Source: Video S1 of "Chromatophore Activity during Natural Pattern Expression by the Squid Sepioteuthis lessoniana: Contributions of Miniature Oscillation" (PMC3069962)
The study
The authors film the skin of semi-intact squid, Sepioteuthis lessoniana, that display body patterns spontaneously, and measure the size of single black chromatophores over time. A chromatophore is a pigment-containing cell surrounded by radial muscles, which are controlled by motor neurons in the brain; muscle contraction expands the pigment cell. They compare the dark "feature" areas of a pattern with its pale "background" areas.

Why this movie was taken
It is one of the example recordings of the mottled dorsal mantle (MDM) pattern, a camouflage pattern, here called MDM 1. The squid was anaesthetised, pinned, and filmed after it had recovered. The view is the dorsal mantle surface, 4.7 × 6.5 mm, under a stereomicroscope with cold-light illumination and a colour camera. There is no stain or reporter; colours are those of the skin. Single panel, no printed clock or scale bar. Recording was at 30 frames per second; the authors analysed the 3.3 s stretch from 3.5 to 6.8 s of the clip.

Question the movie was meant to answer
How does the size of individual chromatophores behave over time while the pattern is displayed, and does this differ between areas of the skin or between chromatophores?

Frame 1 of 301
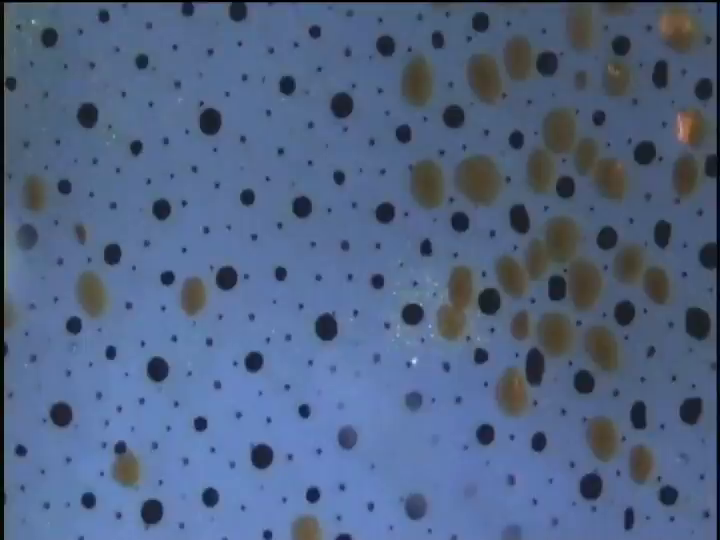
The dorsal mantle skin is a neuromuscular display sheet. Each chromatophore is an elastic sac of pigment pulled open by radial muscles. In squid generally, motor neurons in the brain drive these muscles directly; contraction spreads the pigment and relaxation lets the sac recoil (PMC13345625). Chromatophore area is therefore a readout of muscle tension and, indirectly, of motor drive. The experiment asks whether that drive holds each black chromatophore at a steady size during a mottle or lets it fluctuate, and whether dark features and pale background differ.

The skin is now in an uneven, partly expanded state. Lighter-pigmented chromatophores, probably the yellow-brown class, are broadly open and crowded on one side of the field, but only a few are open elsewhere. Black chromatophores are mostly small, compact discs. Many pinpoints lie between them, probably retracted or young chromatophores, but a pinpoint is too small to show its colour class. Several among the open lighter cells are oblong or blunt-cornered, which suggests unequal pull from their radial muscles. That crowded patch may belong to a dark feature and the sparser skin to background, though clustering could also reflect anatomy. A few faint, soft-edged black chromatophores probably lie deeper or under overlying tissue. One frame cannot show whether any of these sizes are being held steady.

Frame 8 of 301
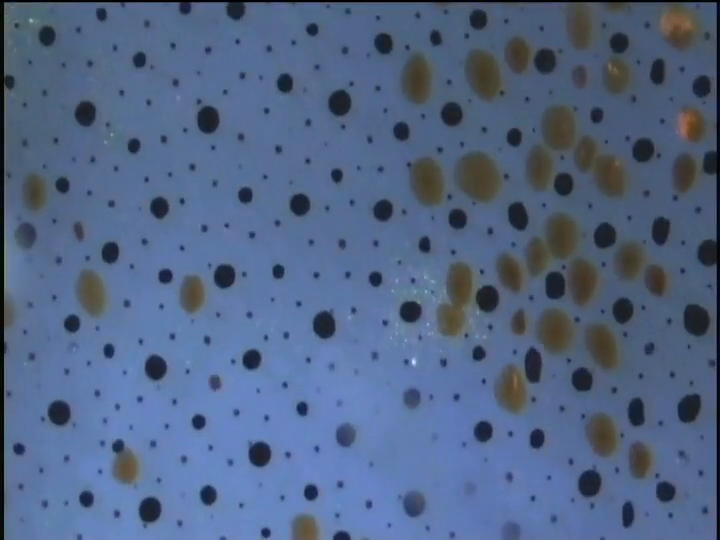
Motor drive to several black chromatophores in the crowded patch dips and returns together within about a quarter of a second. The elongated cell shrinks most, losing about 60% of its area before re-expanding. Its rectangular neighbour, an oval at the patch's edge and several cells on the far side also narrow, by roughly a fifth to two fifths, and widen again at the same moment. Their radial muscles have probably relaxed briefly and contracted again under shared input, because other black cells in and around the patch barely change.

Several lighter chromatophores also recoil. One near the lower edge of the patch shrinks and partly reopens, while others remain smaller and look darker and redder as their pigment is packed into less area. Most of their neighbours hold steady, so general skin stretch is an unlikely cause.

In the sparser skin, a pinpoint opens into a small brownish spot, so at least some pinpoints are retracted lighter chromatophores and not black ones. The larger black cells there stay constant, but the interval is too short to compare the two areas.

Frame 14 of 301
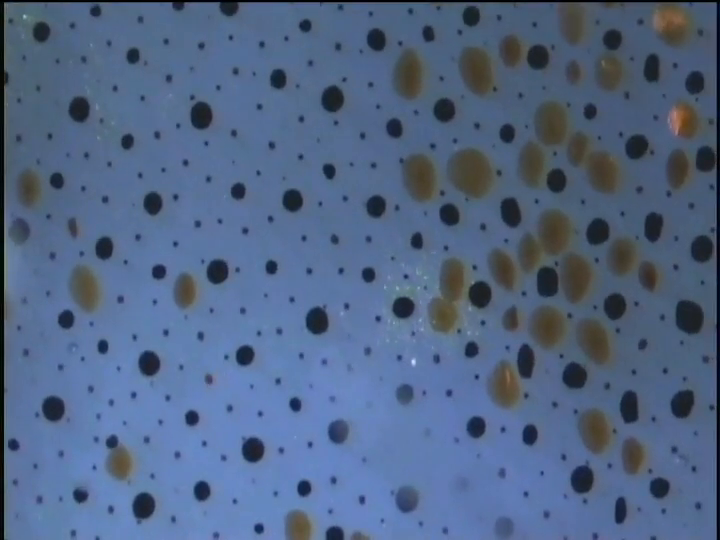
Several black chromatophores in the crowded patch dip nearly in step a second time. The elongated one, its rectangular neighbour and others farther down and across the patch stay open at first, then narrow for two or three frames and re-expand within about 0.1 s. The rectangular cell and the one farther down end about a quarter to a third larger in area than they began, and a few other black cells nearby also finish larger and blockier, as if their radial muscles now pull harder.

The same group dipping twice strengthens the case for shared input. In other cephalopods, one motor neuron can drive several chromatophores (PMC13345625), so a shared motor unit is a likely cause, although synchronous firing of separate neurons would look the same. Neighbouring open lighter cells change much less, arguing against skin stretch.

In the sparser skin, larger black cells stay nearly constant, while a small reddish chromatophore retracts towards a dot. The difference between areas is suggestive, but 0.2 s is too short to establish it.

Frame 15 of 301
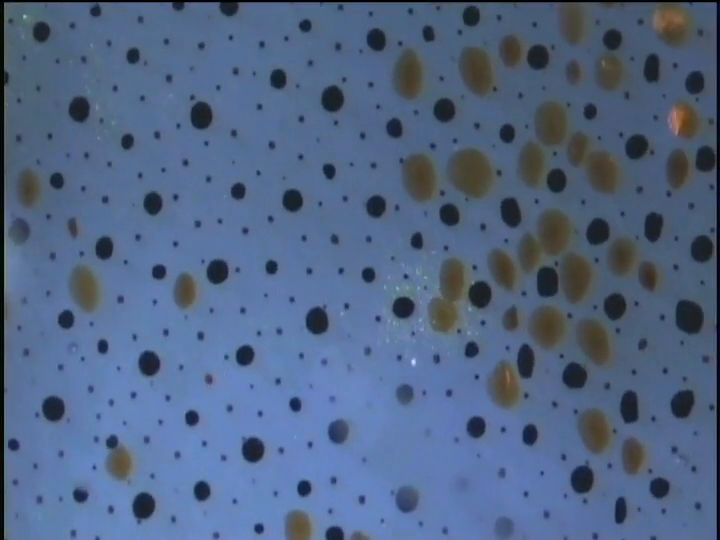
The skin cannot be judged to have held still here, because this frame repeats the previous one, as about one frame in three does in this recording. The elongated black chromatophore, its rectangular neighbour, the open lighter cells and the discs of the sparser skin all look the same only because the moment is the same. The pair therefore says nothing about muscle tension, motor drive or the comparison between the two areas.

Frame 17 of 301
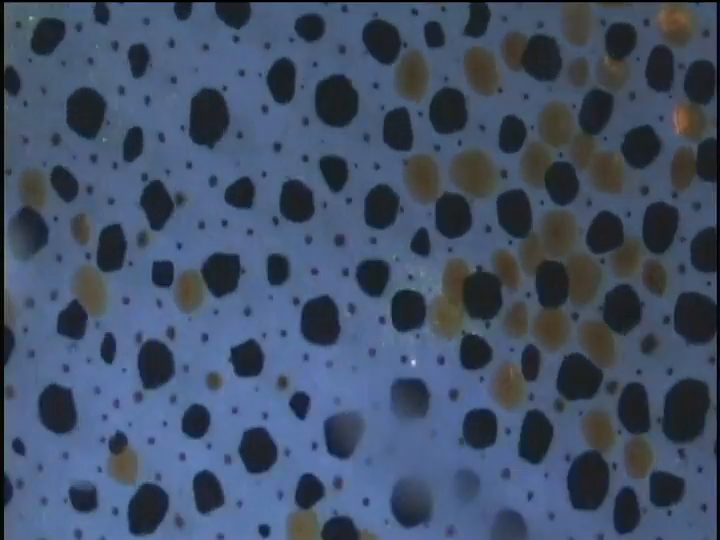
Nearly every sizeable black chromatophore across the field is now thrown open within two frame steps, about 67 ms, probably by a burst of motor drive from the brain to the black class. Their area rises about fourfold on average, so diameter doubles, and round discs become polygons, as expected when radial muscles pull at discrete points on the sac's rim.

Recruitment is slightly staggered: most cells begin to enlarge in the first step and continue in the second, while a few, including one beside the crowded lighter patch, wait and open abruptly in the second. Separate motor units with slightly different delays would explain this. The elongated black cell that flickered earlier barely joins.

The open lighter chromatophores respond far less. Most in the patch change little, whereas several in the sparse skin widen by about a sixth to a third in area, and a few small retracted ones begin to open. The spacing of the pinpoints is unchanged, ruling out skin stretch, so the lighter class probably receives weaker or separate drive. Most pinpoints stay closed.

The apparent steadiness of black cells in the sparser skin was only temporary; both areas share this expansion, which may be a general darkening rather than mottle-specific drive.

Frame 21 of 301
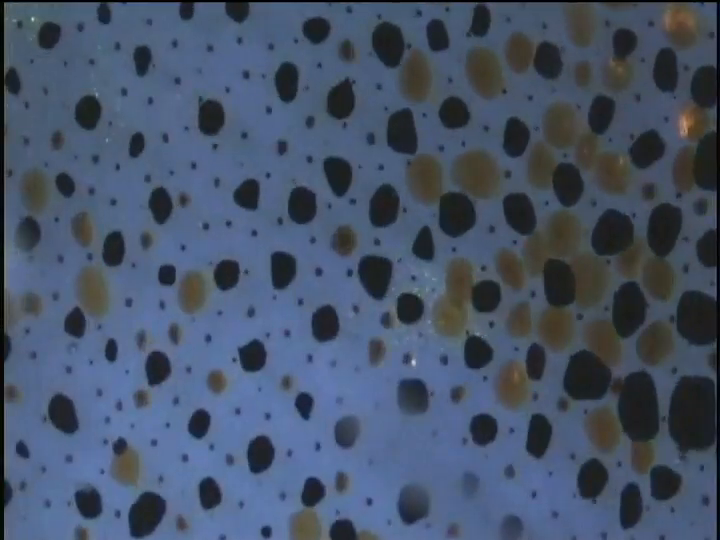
The burst of black chromatophore expansion is already breaking up, with neighbouring cells now doing opposite things. Across the sparser skin, many large black polygons shrink and round off over about 67 ms, as expected when radial muscles let go and the elastic sacs recoil. Others there enlarge at the same time: one black cell recoils while its near neighbour becomes taller and wider. Opposite changes so close together rule out skin stretch and suggest interleaved motor units whose drive rises and falls at different times.

Beside the crowded lighter patch, several black cells recoil too, but a cluster along its far margin opens further, two of them strikingly. The shared darkening is therefore giving way to local differences, though not yet to a clean feature–background boundary.

Several retracted lighter chromatophores now open into brown spots, some in the sparse skin and others within the crowded patch. Their opening trails most of the black expansion, so the colour classes may receive separately timed commands, or the lighter cells' muscles may respond more slowly.

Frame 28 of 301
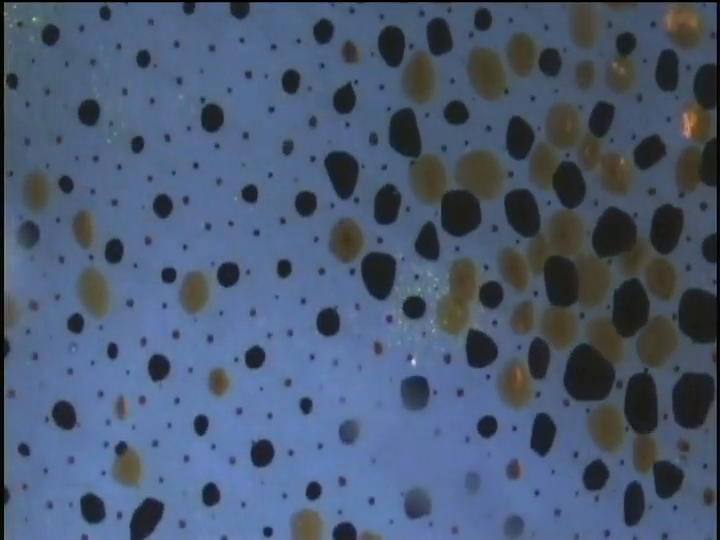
The skin is sorting into a feature-like area and a paler surround. In the sparse skin, most black chromatophores recoil quickly over the first two or three frames, then hold as small round discs, the shape expected when radial muscles slacken and sac elasticity dominates. Around the crowded patch, several black cells also dip but then re-expand into polygons within about 0.1 s and stay open. Motor drive has probably returned selectively to their units, so a shared burst followed by unequal renewed drive could produce the contrast.

The boundary is imperfect: rounded black cells remain among open neighbours, one large cell in the sparse skin stays oblong, and the two strikingly opened cells at the patch's far margin partly recoil. A blurred black cell below the patch, still open from the burst, shrinks for about 0.2 s and then abruptly reopens.

Most newly opened brown spots collapse to reddish dots, suggesting brief twitches, whereas one near the patch keeps widening. The broadly open lighter cells barely change, consistent with separate, steadier drive.

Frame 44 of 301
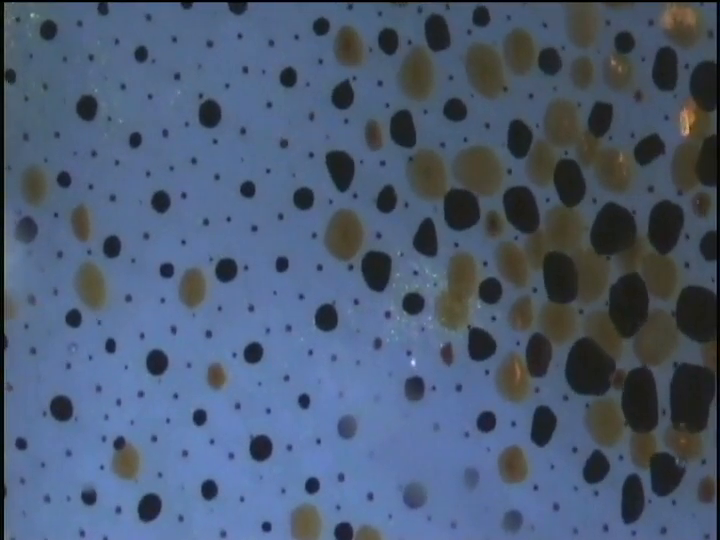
The mottle's contrast sharpens as motor drive becomes concentrated in the crowded patch. Over about half a second, black chromatophores in the patch's interior stay as large polygons and several end larger, but they do not hold still: many dip together for about 0.1 s, losing roughly a tenth to a third of their area, and widen again, with another shared widening as the interval ends. Their radial muscles are therefore probably kept contracted by repeated bursts of drive. Several black cells on the side facing the sparse skin shrink, and the oblong holdout in that skin recoils to a disc while its neighbour also shrinks. The other rounded discs there barely change, probably near their relaxed size.

Retracted lighter chromatophores in and around the patch now open, including one below it that grows from a reddish spot to a broad brown disc in roughly a quarter second and stays open. This qualifies my brief-twitch reading: some lighter cells gain sustained drive, so both colour classes probably contribute to the feature, with separate timing.

The blurred black cell below the patch shrinks, reopens and shrinks again, while one lighter cell at the margin opens and partly recoils. The margin may receive weaker or intermittent drive.

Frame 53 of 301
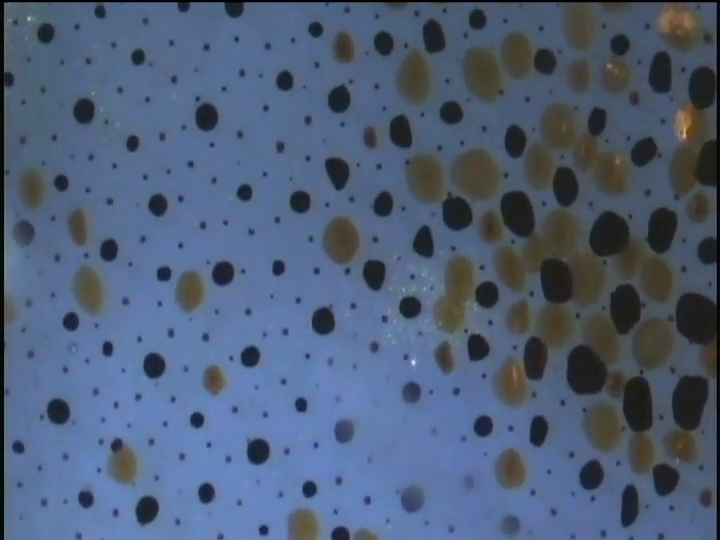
Motor drive to the feature's black chromatophores is probably ebbing, by steps. The shared widening collapses within one frame step or two, cutting many of the large polygons by about a tenth to a third in area. They partly re-expand about 0.1 s later, then narrow again to end roughly a fifth to two fifths smaller than they began. Several smaller cells facing the sparse skin shrink at least as much. Steps this fast suggest that the radial muscles relax between bursts of drive that are themselves weakening, and are not slackening smoothly.

The black discs in the sparse skin barely change, as expected near their relaxed size, so contrast falls mainly because the feature fades.

Most broadly open lighter cells hold steady. Two near the patch's upper edge shrink, while several retracted ones within and below the patch widen from reddish spots to brown discs. These opposing changes again argue against skin stretch and support separate drive to the lighter class.

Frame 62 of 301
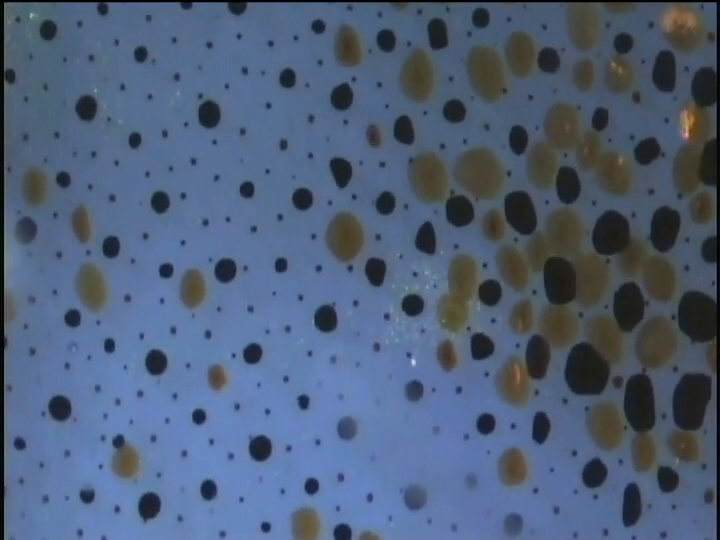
Motor drive returns to the feature's black chromatophores in another brief pulse, so part of the fade I described was a trough. Within two frame steps many black cells in the crowded patch widen together, including smaller angular ones facing the sparse skin. They stay open for roughly 0.1 s, then recoil over the next 0.1 s or so. In the final step the elongated and rectangular cells inside the patch reopen, while those facing the sparse skin stay small. Shared input probably starts the pulse, with separate motor units deciding which cells are driven again. Several cells peak below their size half a second ago, so the pulses ride on a falling average. The feature seems to be kept dark by repeated contractions, not constant tension.

The sparse skin's black discs hardly respond, probably because their motor units receive little of this drive.

Most broadly open lighter cells change little. One small lighter cell above the patch opens and recoils alongside the black cells, another near the upper edge ends wider, and one deep in the patch collapses to a dot, so the colour classes are not strictly separate in timing.

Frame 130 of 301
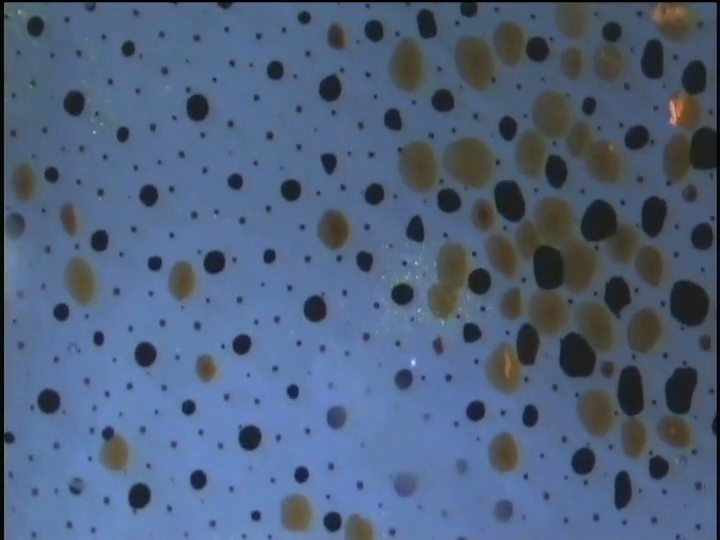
The mottle persists about two seconds later, but motor drive to the feature has weakened and drawn inward. Much of that withdrawal is abrupt: shortly after the last pulse, a row of black chromatophores facing the sparse skin recoils together, several losing half or more of their area within about 0.1 s. Their radial muscles are not fully slack, because the row partly reopens in step roughly 1.7 s later, for about a third of a second, and recoils again. Black cells inside the crowded patch remain the largest, though many are smaller than before.

The interior cells still pulse, widening, narrowing and widening again around a lower average size, on a different schedule from the row at the margin. Different motor units probably serve the two groups. Black discs in the sparse skin stay almost constant, so the two areas differ in fluctuation as well as size.

My reading of the lighter cells as steadily driven holds only for part of that class. Several at the patch's edge have collapsed to reddish spots and one deep inside is smaller and darker, while many broad neighbours stay open. Spacing between cells is preserved, so selective muscle relaxation, not skin contraction, explains the shrinkage.

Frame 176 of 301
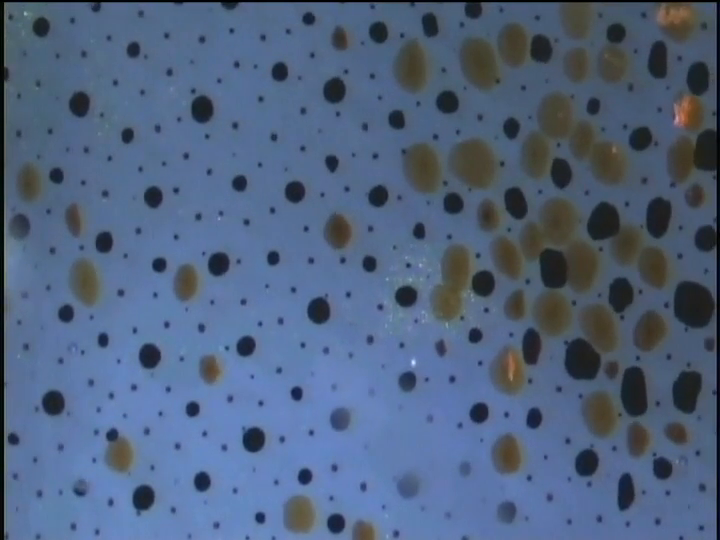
Irregular pulses of motor drive dominate the feature over about 1.5 s, while its average size falls only slightly. The elongated black chromatophore, the rectangle and the polygon near it and the oval at the patch's edge widen and narrow several times, often within about 0.1 s, so their muscles probably receive shared bursts. The oval and a small cell facing the sparse skin are small at the end because this moment falls in a trough; over the whole interval their average sizes hardly change, so motor drive is not clearly retreating inward. Cells deeper in the patch pulse together as another group, partly out of step with the first, which fits separate motor units.

The sparse skin's black discs vary by only 1–3%, so fluctuation remains concentrated in the feature.

At the patch's lower margin, a broad lighter chromatophore collapses within about 0.1 s, then partly reopens, shrinks and begins to reopen. Its neighbour shrinks later and reopens only partly. Most other broad lighter cells hold steady, suggesting local loss of drive rather than class-wide relaxation.

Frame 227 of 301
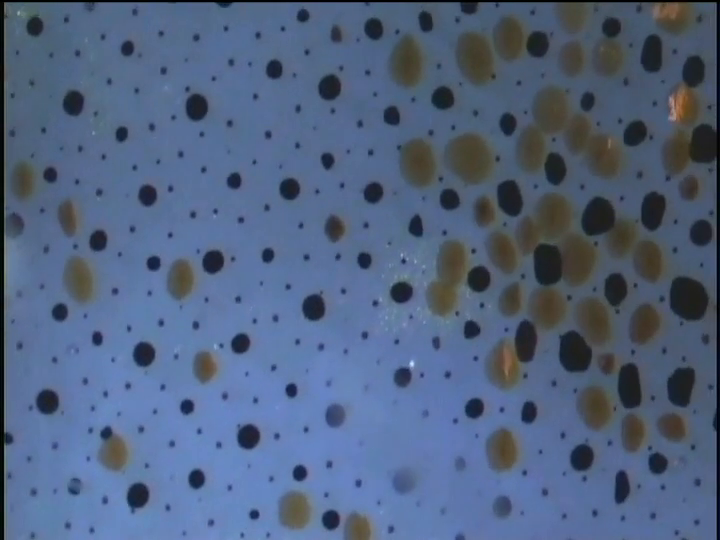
Motor drive to the feature's black chromatophores keeps arriving in irregular shared pulses, while their average size inside the patch stays about level. The rectangle, the large polygon, the oval at the patch's edge and their neighbours widen together several times. In the sharpest pulse, near the end, the rectangle gains about three quarters of its area and the oval more than doubles, within about 0.1 s, and both recoil over the next 0.1–0.2 s. One small cell facing the sparse skin joins that pulse, so a shared motor unit or shared command probably reaches across the boundary. The margin's black cells end a little smaller on average.

Motor drive also returns to some lighter chromatophores at the feature's lower margin. The margin cell that had repeatedly collapsed is broad again for most of the interval, then shrinks and partly reopens, and its neighbour widens, shrinks and widens again, so the loss of drive I described there was temporary.

The sparse skin's black discs stay almost constant, but its lighter cells are not all steady: two nearer the patch contract into smaller, darker, redder spots while others there stay open. Background steadiness therefore applies mainly to the black class.

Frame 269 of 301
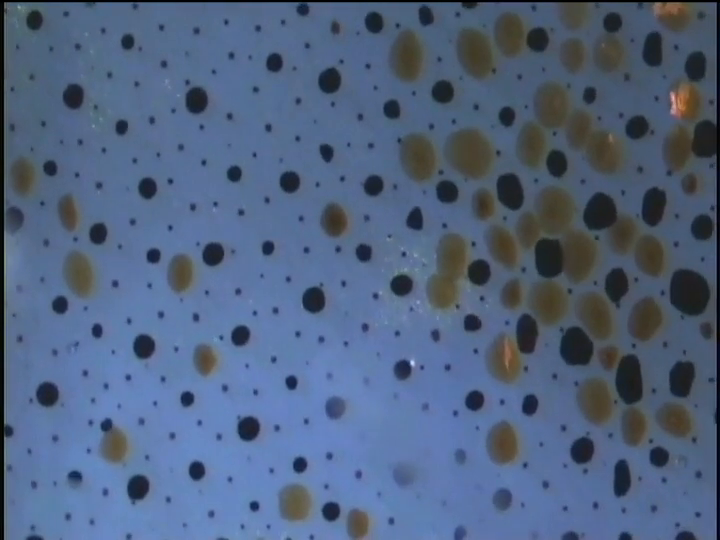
The feature's black chromatophores still receive pulsed motor drive, but around a slowly falling average: inside the patch their summed area drops by roughly a tenth across these 1.4 s. The rectangular cell, the large polygon below it and the dark oval at the patch's edge widen together about halfway through, narrow for a few tenths of a second, widen together again, recoil briefly and widen once more. The elongated black cell follows these pulses and ends close to its earlier size, like the others. Spacing between pulses is uneven, so irregular shared bursts, probably reaching several motor units at once, fit better than a fixed rhythm.

The sparse skin's black discs keep their sizes while the skin shifts bodily, so this passive movement does not account for the pulses.

The two contracted lighter cells near the patch now diverge: one partly opens, recoils and reopens to a broad brown oval, while the other opens briefly, shrinks to a dot and only flickers afterwards. At the feature's lower margin, one lighter cell ends broader. Drive to lighter cells therefore remains local and variable.

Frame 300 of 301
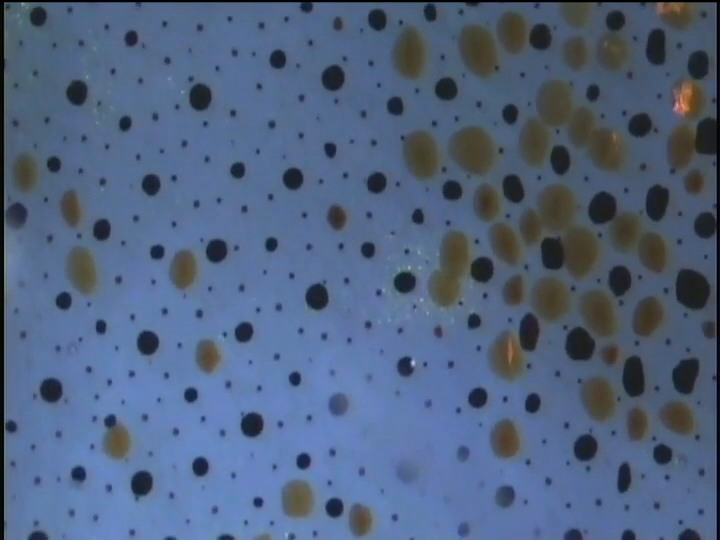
Motor drive to the feature's black chromatophores keeps pulsing but weakens, and the recording ends as their muscles relax again. The rectangular cell, large polygon and oval in the patch stay broad at first, narrow over about 0.2 s, then jump open together within a single step and recoil within about 0.1 s. A weaker shared re-expansion follows, and they narrow again in the last few frames. Most of the patch's large black cells end smaller, and their average size in the final half second is the lowest since the initial burst, which fits fading shared input. The teardrop-shaped cell facing the sparse skin had partly reopened and now recoils to a small spot, so some muscles at that margin still receive drive.

The sparse skin's black discs hold their sizes even as the skin shifts. After the initial skin-wide burst, fluctuation is therefore concentrated in the feature, while the background cells probably rest near their relaxed size.

Lighter cells remain individual: the brown oval near the patch shrinks to a darker, redder spot and stays contracted, one at the patch's edge widens slightly, and most hold steady.

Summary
Each chromatophore's size reflects a contest between radial muscles, driven by brain motor neurons, and the elastic recoil of its pigment sac. At first (0–0.5 s) most black cells were small, while several in the patch crowded with open lighter cells dipped and re-expanded together twice. At about 0.53 s nearly every sizeable black cell across the skin opened within about 67 ms, roughly doubling in diameter, probably from a burst of motor drive. By 0.9 s most black cells in the sparse skin had recoiled to discs, while those in and around the patch stayed open or reopened, which created the mottle. Contrast sharpened by 1.4 s, but the feature was already kept dark by brief shared pulses around a falling average. At about 2.3 s a row of black cells facing the sparse skin recoiled together within about 0.1 s, which drew the feature inward. Its interior cells kept pulsing irregularly to the end at 10 s, their summed area falling by about a third between 3 s and the end, while background discs stayed nearly constant. Lighter cells followed partly separate timing: in the burst, retracted ones opened about 0.1 s after the black cells, and later many held broad while a few opened or collapsed individually.

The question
Yes for this clip: area traces of single cells separate the two areas. In the authors' stretch (about frames 106–205) most black discs in the pale background varied by only 1–3% around their trend, close to what the image can resolve, whereas most pulsing feature cells varied by about 7–26%. Background cells are not incapable of expanding: they opened about fourfold in area in the burst. Chromatophores also differ within the feature. Some discs in and beside it were as steady as background. The pulsing cells fell into overlapping groups: a rectangle and an oval about 0.7 mm apart moved almost together (r about 0.86), a second group deeper in the patch did the same, and the two were nearly independent of each other in places (r about 0.1), while a large polygon between them followed both. A row at the margin formed a third. Overlapping motor units would explain this, as motor units spanning several chromatophores do in other cephalopods (PMC13345625), but common input to separate neurons would look alike. The pulses had no single rhythm. Steadiness is not a fixed property of background: in Video S2, which by its cell layout shows the same skin, many black cells on the pale side fluctuated by 10–35% next to neighbours that varied by 1–3%.

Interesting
1. The mottle emerged from a skin-wide burst (frames 17–44), and Video S2 also opens with one before its mottle. The brain may issue a general darkening command, then withdraw drive selectively, or the burst may be an unrelated flash or a response to disturbance. The sequence in two clips is clear; its cause is uncertain. More pattern onsets, with motor nerve recordings, would show whether a burst usually comes first.

2. Open lighter chromatophores already marked much of the future feature in frame 1, before its black cells stayed open, and the feature in Video S2 covers the same lighter-rich area. The classes may share a territorial map but have separate drive, or lighter cells may simply be denser there. I am fairly sure of the overlap, unsure of its meaning. Mapping all lighter cells, including retracted ones, and filming a different pattern at this site would separate these.

3. The skin shifts back and forth roughly once per second, perhaps from ventilation. The pulses do not follow it: correlations between this movement and feature cell size are weak (at most about 0.2), so passive movement is an unlikely cause. The source of the movement is a guess; recording mantle pressure alongside would identify it.

